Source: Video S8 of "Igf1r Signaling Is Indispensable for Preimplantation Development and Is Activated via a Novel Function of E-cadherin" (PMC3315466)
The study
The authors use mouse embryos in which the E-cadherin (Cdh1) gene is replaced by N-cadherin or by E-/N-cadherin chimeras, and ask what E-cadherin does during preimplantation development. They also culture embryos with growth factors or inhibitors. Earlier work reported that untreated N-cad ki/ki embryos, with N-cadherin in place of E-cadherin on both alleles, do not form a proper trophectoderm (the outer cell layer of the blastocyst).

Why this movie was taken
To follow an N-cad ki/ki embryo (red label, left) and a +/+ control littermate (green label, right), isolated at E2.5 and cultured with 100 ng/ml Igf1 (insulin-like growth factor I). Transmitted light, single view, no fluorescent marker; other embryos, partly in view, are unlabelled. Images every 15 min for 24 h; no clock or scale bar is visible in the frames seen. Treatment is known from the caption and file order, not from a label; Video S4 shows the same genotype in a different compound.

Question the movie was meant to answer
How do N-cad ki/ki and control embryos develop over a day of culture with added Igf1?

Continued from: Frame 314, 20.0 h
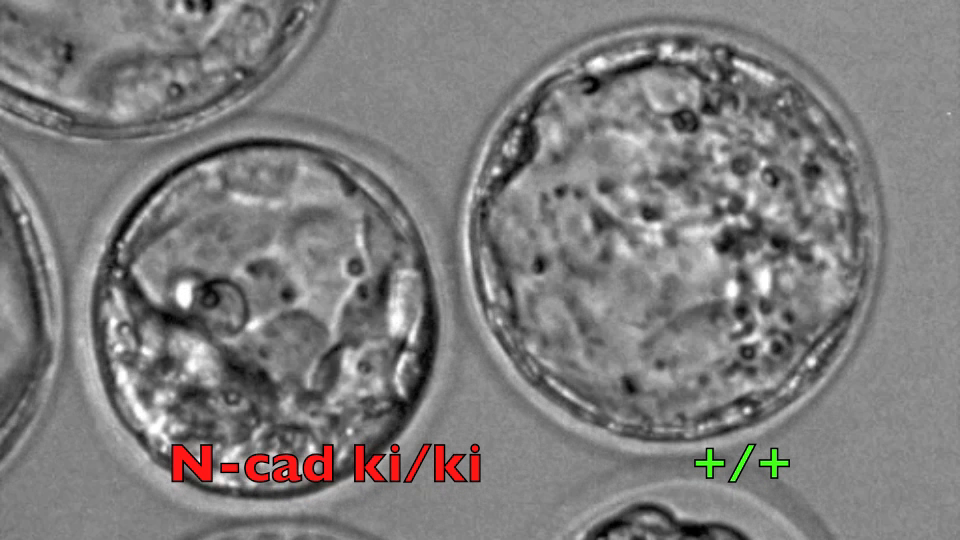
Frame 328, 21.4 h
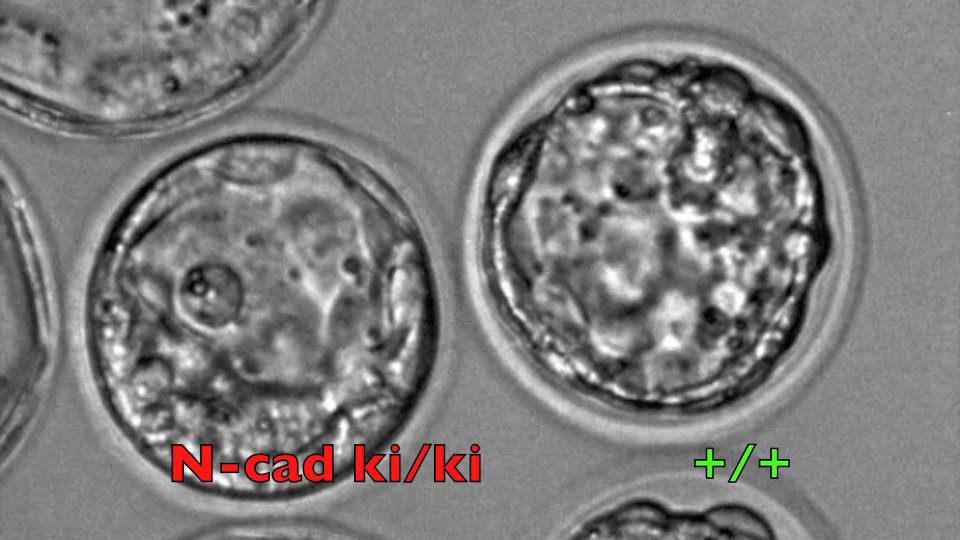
The control's trophectoderm leaks again: the blastocyst stays distended through 21.2 h, then loses about one-sixth of its diameter by the next image, roughly 40% of its volume if it is near-spherical and a drop as large in proportion as its first collapse. Its outer cells thicken and dome, pulling away from the zona mainly on the side away from the mutant. The speed again favours fluid escaping through opened junctions, followed by elastic and contractile recoil. The cells are not packed into a solid cluster this time, so some fluid space probably remains, though thickened wall cells above and below obscure it. Before this, from 20.5 h, a granular cell group with a straight, taut edge becomes distinct; whether it moved into view or contracted, and whether it helped cause the leak, is unclear.

The N-cad ki/ki embryo holds its fluid while the E-cadherin control loses some, so its N-cadherin-joined wall is keeping an effective seal. The cavity floor levels and the granular mass spreads into a crescent by 21.4 h, consistent with continued inflation, though rotation could contribute. The expelled body is now a clear sphere with a few granules, more like a swollen dying cell or fragment than a healthy one.

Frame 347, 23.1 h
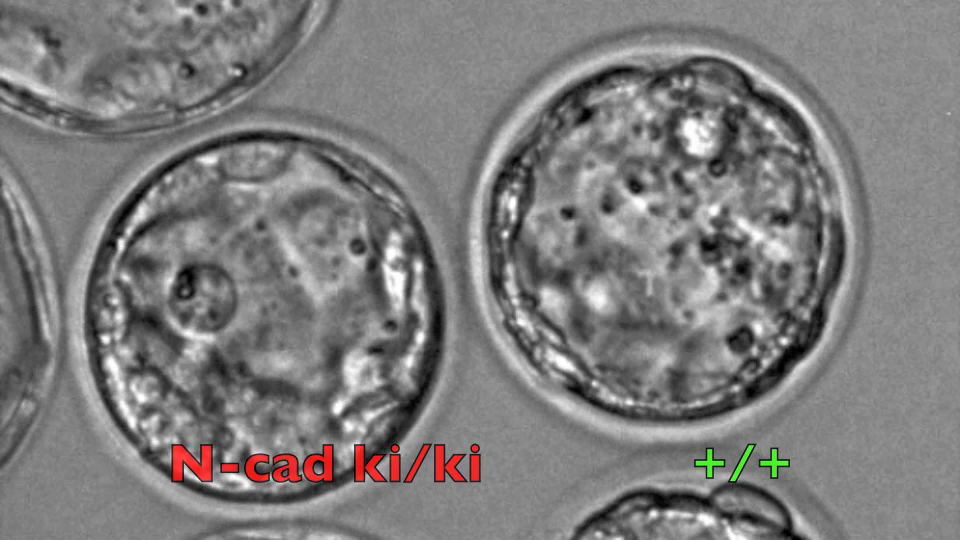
The control's trophectoderm shows the first signs of recovering from the leak at 21.4 h, but the blastocyst stays contracted for several images. The thick, domed outer cells are drawn out into a somewhat thinner, smoother wall from 21.9 h, before the embryo measurably widens; only by about 22.8 h does it win back perhaps a quarter of its lost diameter. A few cells are still domed on the side away from the mutant, so recovery is far from complete. This slow start fits resealing followed by pumping, against an abrupt loss. The taut-edged granular group is no longer distinct, consistent with contraction relaxing, though rotation could contribute. A bright, rounded body now sits near the wall; whether it is a dying cell, a fragment or a vacuole cannot be told.

The N-cad ki/ki embryo stays distended without a collapse, so its N-cadherin-joined wall still holds fluid. Its cavity barely changes, the crescent of granular cells shifts slightly, and the expelled sphere persists without rejoining or dividing. Under Igf1 this embryo therefore formed a late, lasting cavity, but without an untreated mutant or lineage markers, neither rescue by Igf1 nor true trophectoderm is shown here.

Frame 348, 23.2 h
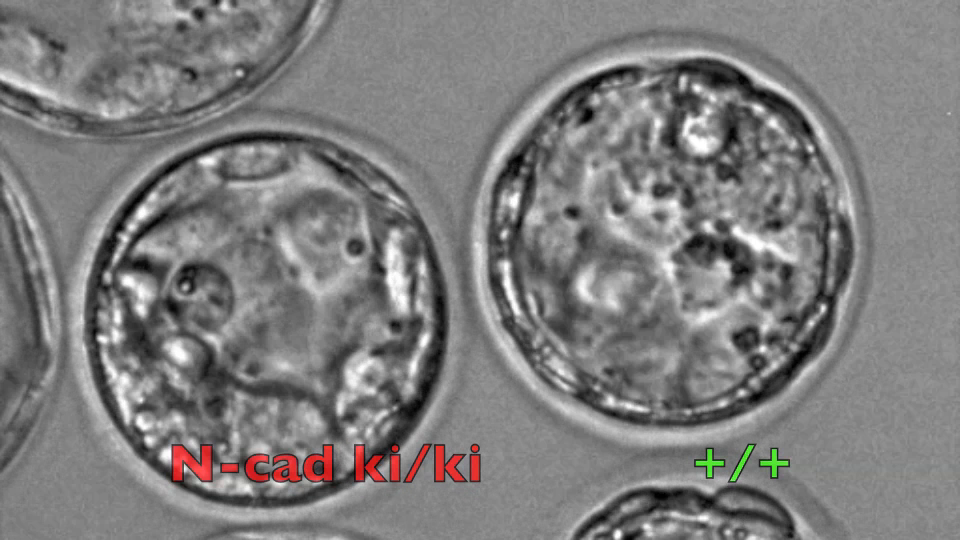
The control's trophectoderm probably continues refilling behind its resealed junctions: the domed cells nearest the granular group flatten further against the zona, although some on the flank away from the mutant still bulge. Pale borders now meet in polygons across the embryo, with dark granules gathered beside one cell. These are probably the outlines of flattened wall cells, as expected of a continuous epithelium.

The N-cad ki/ki embryo still holds its fluid. Its polygonal borders and cavity floor sharpen too, and a bright, rounded body becomes distinct beside the granular crescent, near the expelled sphere; it could be a cell, fragment or vacuole. Because detail sharpens in both embryos within one image interval, a focus shift probably explains much of this, and no new junctions or cell movements need be inferred. The borders do support a multicellular wall around the mutant's cavity, but not its trophectoderm identity or rescue by Igf1.

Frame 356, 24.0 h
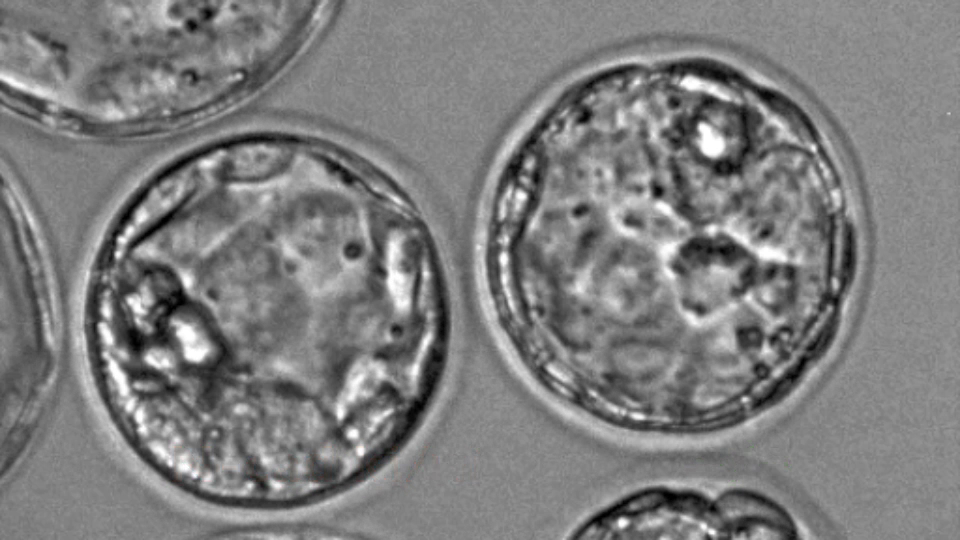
The N-cad ki/ki embryo still holds its fluid at the end of filming, so its N-cadherin-joined wall keeps an effective seal while debris-like bodies change inside. In one abrupt step at 23.6 h, the clear sphere is no longer distinct. A rough, dark-edged body now lies closer to the wall, and the bright body beside the granular crescent looks larger and more refractile. A swollen dying cell or fragment may have burst or shrunk against the wall, but rotation or another focus shift could also swap these bodies in view. Engulfment by neighbours is not resolved. The cavity neither empties nor shrinks, so any cell loss did not breach the wall.

The control's trophectoderm also stays sealed, its polygonal cell borders still visible, but a few outer cells remain domed. The day thus ends with both embryos cavitated: the mutant late and lastingly, the control after repeated leaks and recoveries. Whether Igf1 made the difference requires untreated mutants, and trophectoderm identity requires lineage markers.

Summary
In a preimplantation embryo, cadherins join the outer cells into an epithelium. Tight junctions seal it, ion pumping draws water in, and a blastocoel forms when entry outpaces leakage. The +/+ control begins as a blastocyst, collapses almost completely by 1.4 h, shows clear pockets again by about 2.3 h and regains its starting diameter only near 10.5 h. It grows to a peak near 21 h, loses about one-sixth of its diameter in one image step near 21.4 h, and has recovered only part of it by 24.0 h. Abrupt loss and slow refilling fit junctional leaks followed by resealing and pumping.

The N-cad ki/ki embryo begins as a cohesive, lobed cluster, so N-cadherin supports adhesion. A clear compartment appears near 7.3 h and enlarges by 9.2 h, while the whole embryo starts a steady widening. Its outer surface smooths by 13.7 h, and a larger central space is evident by 15.0 h. After a slight recoil at 16.0 h, the embryo looks blastocyst-like by 17.8 h, with thin outer cells around fluid and granular cells massed opposite. It keeps that cavity to 24.0 h, ending about a quarter wider than it began. The film holds 54 distinct images, about 27 min apart on this 24 h scale but 15 min by the caption, so durations may be up to twofold too long; their order is secure.

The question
With Igf1, the N-cad ki/ki embryo progresses from a solid cluster (0.0 and 6.0 h), through an ambiguous partial cavity (13.7 h), to a blastocyst-like form (17.8, 20.0 and 24.0 h). The control is already cavitated and keeps a working epithelium despite reversible leaks. The movie therefore answers clearly, for this one pair, how the two embryos develop in form: the mutant cavitates, but later than its littermate. It answers only partly whether Igf1 restores a trophectoderm. Untreated homozygous mutants fail to form a proper trophectoderm (PMC3262217), and in the study's Video S9 an embryo lacking E-cadherin altogether stays an uncavitated cluster under the same Igf1. Rescue that needs some cadherin adhesion as well as Igf1 is therefore plausible, but there is no untreated mutant here, only one treated mutant, and no lineage or polarity marker.

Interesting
1. The mutant's cavity seems to begin as an off-centre compartment (7.3–9.2 h) and consolidate by 15.0 h; the iloprost-treated mutant of Video S4 also starts off-centre. Normal blastocysts begin with several pockets that coalesce (PMC6912163), but intracellular vacuoles can also inflate to blastocoel size, and vacuoles are reported in adhesion-defective mouse embryos (PMC8096435). Confidence in fluid uptake is good, because the whole embryo widens; confidence in where the fluid first lies is low. Membrane-labelled 3D imaging with an extracellular dye would test this.

2. The control shrinks markedly twice, whereas the mutant only recoils slightly at 16.0 h. This is not a fixed property of N-cadherin walls: the Video S4 mutant expands and then collapses more than once. This mutant may simply be at an earlier, lower-pressure stage, but with one embryo each that is speculative. Pressure measurements, tracer leakage and ZO-1 imaging in many stage-matched embryos would help.

3. A rounded body appears in the mutant's cavity at 17.8 h, becomes a clear sphere, and is no longer distinct by 23.6 h. It may be a dying, expelled cell, perhaps one that failed to integrate, lost without breaching the seal. The control also acquires unidentified rounded bodies (from 15.5 and 21.9 h), so such bodies need not be specific to the mutant. Confidence is moderate for degeneration and low for its origin. Nuclear and caspase reporters with lineage tracing could decide.

